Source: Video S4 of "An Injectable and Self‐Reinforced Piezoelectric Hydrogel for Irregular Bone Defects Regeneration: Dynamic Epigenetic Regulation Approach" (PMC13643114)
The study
The authors make a hydrogel from silk fibroin, tyramine-modified carboxymethyl cellulose and MXene-cellulose nanofibres that gives an electrical output when compressed. They test how bone marrow stromal cells (BMSCs, apparently rat) respond to it.

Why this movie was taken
It appears to belong to the live time-series calcium imaging. BMSCs are loaded with Fluo-4 AM (green, brighter when intracellular calcium rises). In the stimulation set-up, cells sit in the centre of a ring-shaped hydrogel; only the gel is compressed, not the cells. Conditions used in the calcium experiments include control, hydrogel alone, compressed hydrogel, and hydrogel with the calcium chelator BAPTA-AM; which one this file shows is not stated. Single panel, 100 frames, 512 by 512 pixels; no printed clock or scale bar, and frame interval unknown.

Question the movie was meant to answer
Does Fluo-4 signal in the cells change over time under this condition, and if so, in which cells, when and how?

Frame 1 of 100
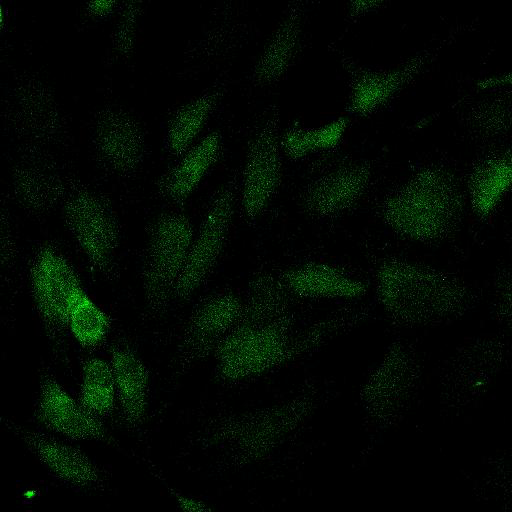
Bone marrow stromal cells, the progenitors that can become bone-forming osteoblasts, hold cytosolic calcium near 100 nM, roughly ten-thousand-fold below the medium, by pumping it out across the plasma membrane and into the endoplasmic reticulum. Opening plasma-membrane channels or IP3 receptors on the ER lets calcium rush down that gradient, and in other work such signals act through calmodulin and its targets to promote osteogenic genes. The experiment asks whether the hydrogel's electrical output can trigger this. Because only the gel is compressed, a response would more likely come from voltage-sensitive entry, perhaps amplified by store release, than from direct squeezing of the cells, though fluid motion could contribute.

At the start, most cells look near rest: spread, spindle-shaped or polygonal bodies carry dim, diffuse Fluo-4 signal, with no obvious hot front or wave. The cells are not uniform, however. A compact cell touching an elongated neighbour is brightest, its signal ringing a darker round centre, probably the nucleus or a large vacuole; a few others are moderately bright. Fluo-4 is a single-wavelength dye, so these differences could reflect higher calcium, more dye or a thicker cell. Only change within each cell over time can separate these, and the treatment condition remains unknown.

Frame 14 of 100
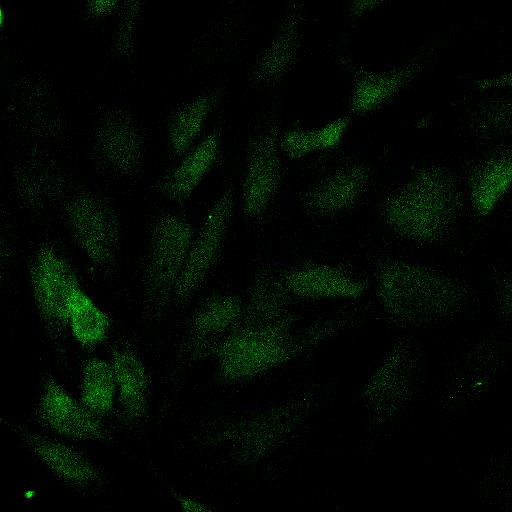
The stromal cells release no visible calcium pulse in this interval: no cell flares and no wave passes between touching neighbours. Their Fluo-4 signal is not flat, however. By frame 14 the typical cell has lost about 6% of its starting brightness, a loss shared by cells of every brightness. A slow common decline is what bleaching, dye leak or focus drift would give, although a small general fall in calcium would look the same. From about frame 12 the cells on the side of the field farthest from the compact cell's cluster begin to fade faster than the rest.

The compact cell and its elongated partner remain among the brightest, and the broad, spread cells stay dim. This stable ranking argues against the bright cells having been caught in a brief calcium spike at the start. Thicker cell bodies, heavier Fluo-4 loading or a sustained higher resting calcium fit better. The quiet does not identify the condition: it could be a control, a calcium-chelated culture, or a baseline before compression.

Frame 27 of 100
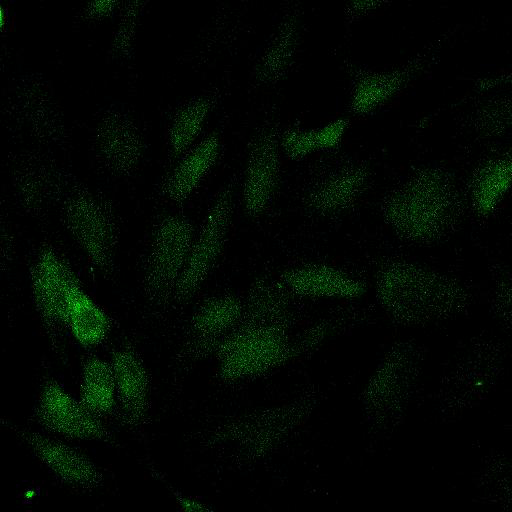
The stromal cells do not respond together here; instead their signal shifts differently on the two sides of the field. Between about frames 12 and 22, cells on the side away from the compact cell's cluster, including the two slim cells joined end to end, drop to about 80% of their starting Fluo-4 signal. The slender and stout cells beside the compact cell and the broad central cells hold close to their starting level over the same frames, the broadest regaining a few percent.

A calcium signal would be expected to follow individual cells or their contacts. This change is instead graded smoothly across the field and includes the dim background around the fading cells, so a tilt of the focal plane or a change in illumination is the likelier cause; a small regional calcium change cannot be excluded. No single cell brightens against its neighbours.

The compact cell keeps its ring. Fluo-4 often enters the nucleus, but organelle-rich cytoplasm can outshine it, and the elongated partner and a spread cell also have a darker oval inside. The dark centre is therefore probably the nucleus.

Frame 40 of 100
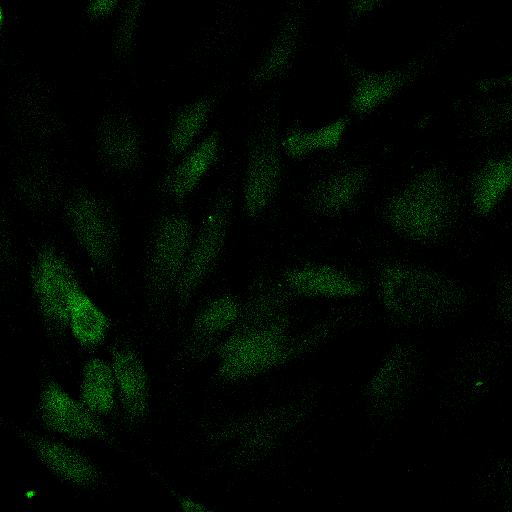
The stromal cells still show no calcium spike through frame 40; what they do is fade. The typical cell is down to about 80% of its starting Fluo-4 signal. The cells near the compact cell, which had held up earlier, now lose roughly a tenth while the far side loses less, so the difference between the two sides narrows. A regional offset that partly reverses fits focus or illumination better than a lasting calcium change.

In other work, mesenchymal stromal cells often oscillate spontaneously through IP3-gated release from the ER and store-operated refilling, most of them with periods near 70 to 100 s (PMC12369127), while some never oscillate in 20 minutes of recording (PMC5397732). None oscillates visibly here. Either these cells are quiescent, their release is suppressed, or the recording so far is short compared with such a cycle; the unknown frame interval leaves this open.

The compact cell's ring persists, its centre a little closer to the rim than at the start because the rim is fading faster. The centre still holds clear signal, which favours a nucleus over an empty vacuole.

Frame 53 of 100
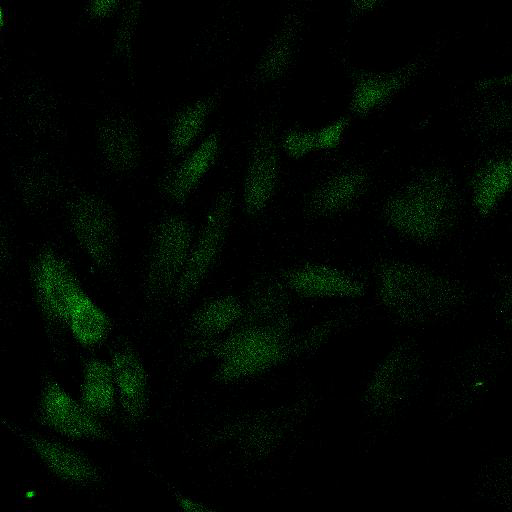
Halfway through, no stromal cell has surged and no signal has passed between touching neighbours. The fading continues: the typical cell keeps about 73% of its starting Fluo-4 signal, bright cells as well as broad, dim ones. A decline this general and gradual is what bleaching or dye loss would produce, though a shared fall in calcium remains possible.

Within the cells, the brightest compartments fade at different speeds. In the slender neighbour of the compact cell, a small bright patch present from the start now stands out more, because the surrounding cytoplasm dims faster than the patch does. It may be the nucleus or a thicker region, where dye is better retained or less affected by focus. The patch in the larger cell nearby fades at the same rate as its own cytoplasm. Nuclear calcium can rise on its own through IP3 receptors on the nuclear envelope, but neither patch gains signal, so no nuclear release is seen. The compact cell's centre likewise gains nothing; it only becomes less dark relative to a rim that is fading faster.

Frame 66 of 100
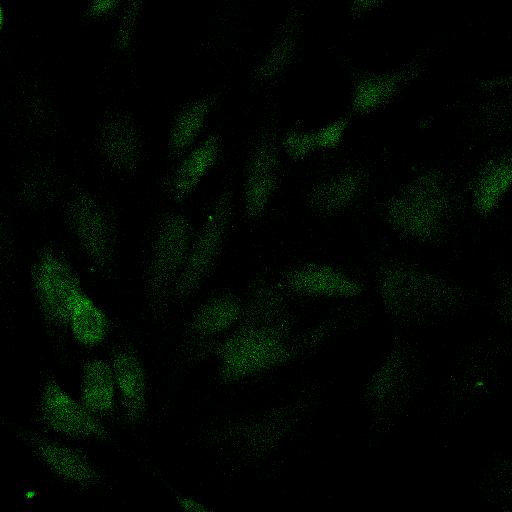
Two-thirds of the way through, the stromal cells remain without a calcium surge, and the touching pairs show no shared rise. They keep their outlines and positions. A ruptured cell would lose Fluo-4 abruptly, and calcium overload would probably make cells contract or bleb; neither happens, so the gradual fading, now to about 70% of the starting signal in the typical cell, probably does not come from cells bursting. Slow leak or export of dye from intact cells would still be compatible with it.

The compact cell's rim has dropped by nearly a third, while its darker centre has lost less, so the ring is softening slowly in one direction. The patch in the slender neighbour persists and its surroundings keep dimming around it. The patch in the larger cell holds a constant share of that cell's signal. None of the three gains signal, which weakens the case for local calcium release and fits fixed cell structure.

If compression has begun, it has not produced a visible rise; unstimulated or calcium-buffered cells could look the same.

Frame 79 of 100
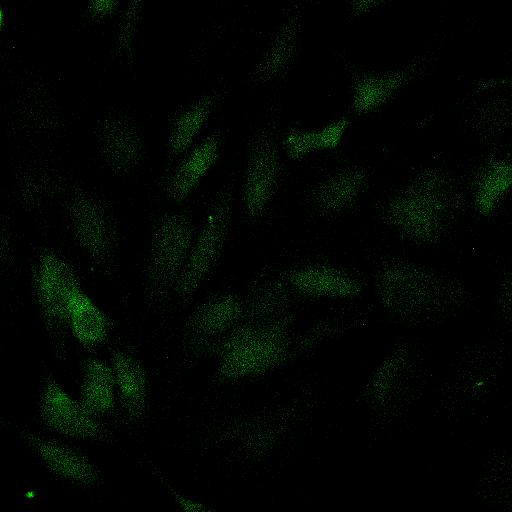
The stromal cells still produce no calcium transient through frame 79: no cell rises and then decays, touching neighbours show no relayed signal, and the bright and dim cells largely keep their ranking while all continue to fade, to about two-thirds of the starting signal in the typical cell. Stromal cells can signal to one another through released ATP in other work (PMC5397732), so one strongly responding cell might have recruited its neighbours, but here there is no initiating cell. There is also no sign of the prolonged plateau that store-operated entry would give after ER stores empty. Very brief or local calcium puffs could be lost in this noise, and a slow small rise could be masked by the fading.

The patch in the slender neighbour stays in place and keeps more of its signal than the cytoplasm around it; the one in the larger cell keeps its constant share. Fixed places without gain favour structure, probably nuclei or thicker regions, over calcium release. A control or calcium-buffered culture fits this quiet, but so does stimulation that evokes no response.

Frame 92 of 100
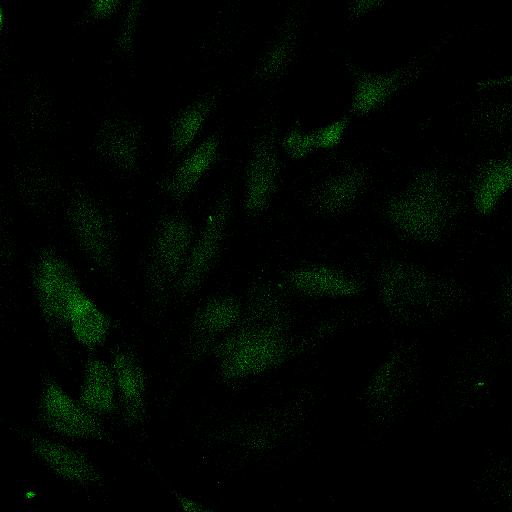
The stromal cells remain free of calcium transients through frame 92. No cell rises and recovers, and neither the compact cell and its elongated partner nor the other touching cells brighten together. The compact cell's ring is now faint: its centre carries close to nine-tenths of the rim's signal, against about three-quarters at the start, because the rim has lost more than a third and the centre less. This is a slow one-way loss of contrast, probably from dye leaving or bleaching in the cytoplasm or from slow focus drift, rather than a rise in nuclear calcium.

The manufacturer's dissociation constant for Fluo-4 is 345 nM, and measured values in cells tend to be higher (PMC5072694), so if cytosolic calcium is near 100 nM most of the dye is unbound and has ample room to brighten. A sibling recording from the same study shows this: many of its cells brighten two- to fivefold and recover, sometimes in neighbouring cells at nearly the same time. The dye and set-up can therefore report responses, although no known trigger confirms that these particular cells could respond.

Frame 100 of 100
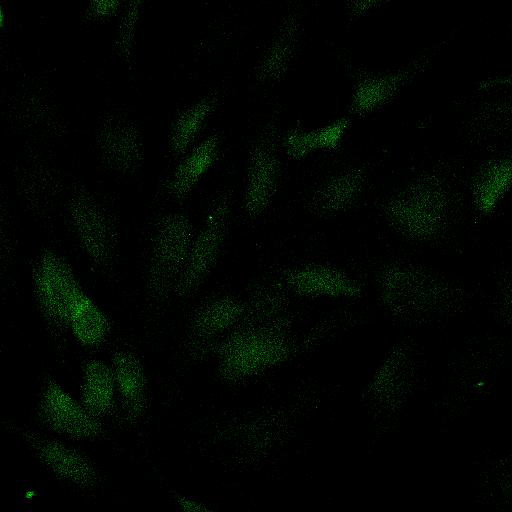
The stromal cells end the recording without having fired a single visible cell-wide calcium transient, but clearly dimmer: through frame 100 the typical cell keeps about 60% of its starting Fluo-4 signal, with cells ranging from under half to about three-quarters. Bleaching is the likeliest main cause, because a bright speck that is probably not a cell fades to about half as well, and two similarly quiet sibling recordings fade to about 40 to 55%. Dye leak, focus drift or a slow fall in calcium may add to it.

The brightest zone of the compact cell lies where it meets its elongated partner, probably because the two bodies overlap and their dye adds up. It fades smoothly, much as its surroundings do, so nothing points to a calcium microdomain at the contact.

So, under this condition, no cell gives a sustained Fluo-4 rise. Uncalibrated Fluo-4 cannot say what the resting calcium level is. Control or gel without compression would fit, as would BAPTA buffering or ineffective stimulation. Telling them apart needs the condition, frame timing and an ionophore response.

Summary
Bone marrow stromal cells keep cytosolic calcium low by pumping it out of the cell and into the ER. Voltage-sensitive channels or IP3 receptors could let it flood back, and Fluo-4 would brighten. Neither route produced a visible surge here. At frame 1 the spread, spindle-shaped or polygonal cells carried diffuse signal, strongest in a compact cell and its elongated partner. All cells then faded steadily: the typical cell kept about 83% of its signal by frame 27, 73% by frame 53, 67% by frame 79 and 60% by frame 100. The ranking largely held, and touching neighbours relayed nothing. Between about frames 12 and 22, cells on the side of the field away from the compact cell's cluster lost about a fifth of their signal while those nearer it held level; the change was graded across the field and partly evened out by frame 40, so focus tilt or illumination probably explains it. Cells kept their shape and place, suggesting intact membranes. Bleaching probably causes most of the fading, with dye leak or focus drift possible and falling calcium not excluded.

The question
Does Fluo-4 signal change? Yes, but downward: a substantial, gradual loss of roughly 40% across the cells, with no transient rise in any of them. A cell-wide rise of about 15% lasting several frames should have been visible in nearly every cell, so larger lasting events are unlikely. Smaller, briefer or local ones could be missed, and a slow rise could hide under the fading. A sibling recording from the same study shows cells brightening two- to fivefold, so the dye and set-up can report responses, whereas two other siblings fade with little or no spiking, much like this one. The movie cannot say why these cells are quiet. Control, uncompressed gel, BAPTA and ineffective stimulation all fit, because condition, stimulus time, frame interval and a positive control on these cells are missing.

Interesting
1. No cell visibly oscillates, although mesenchymal stromal cells often do in other work, most with periods near 70 to 100 s (PMC12369127). The cells may be quiescent, buffered or filmed too briefly. I am confident that large sustained events are absent, but not of the cause. Longer timed recording, then ATP and ionomycin, with and without BAPTA, would test this.

2. The compact cell's signal rings a darker centre that slowly loses contrast in one direction, from about three-quarters to nearly nine-tenths of the rim, because the rim fades faster. Its partner and a spread cell also have a darker oval inside, so the centre is probably a nucleus surrounded by dye-rich cytoplasm. Why the rim fades faster is uncertain: dye loss, bleaching or slow focus drift. A nuclear stain, ER and mitochondrial markers, and z-stacks would help.

3. The two sides of the field diverge at about frames 12 to 22, although no cell fires. The smooth gradient and dimming background favour optics over calcium, but a weak regional response is not excluded. Ratiometric Fura-2 imaging with focus lock, and a log of when the gel was compressed, would separate these.

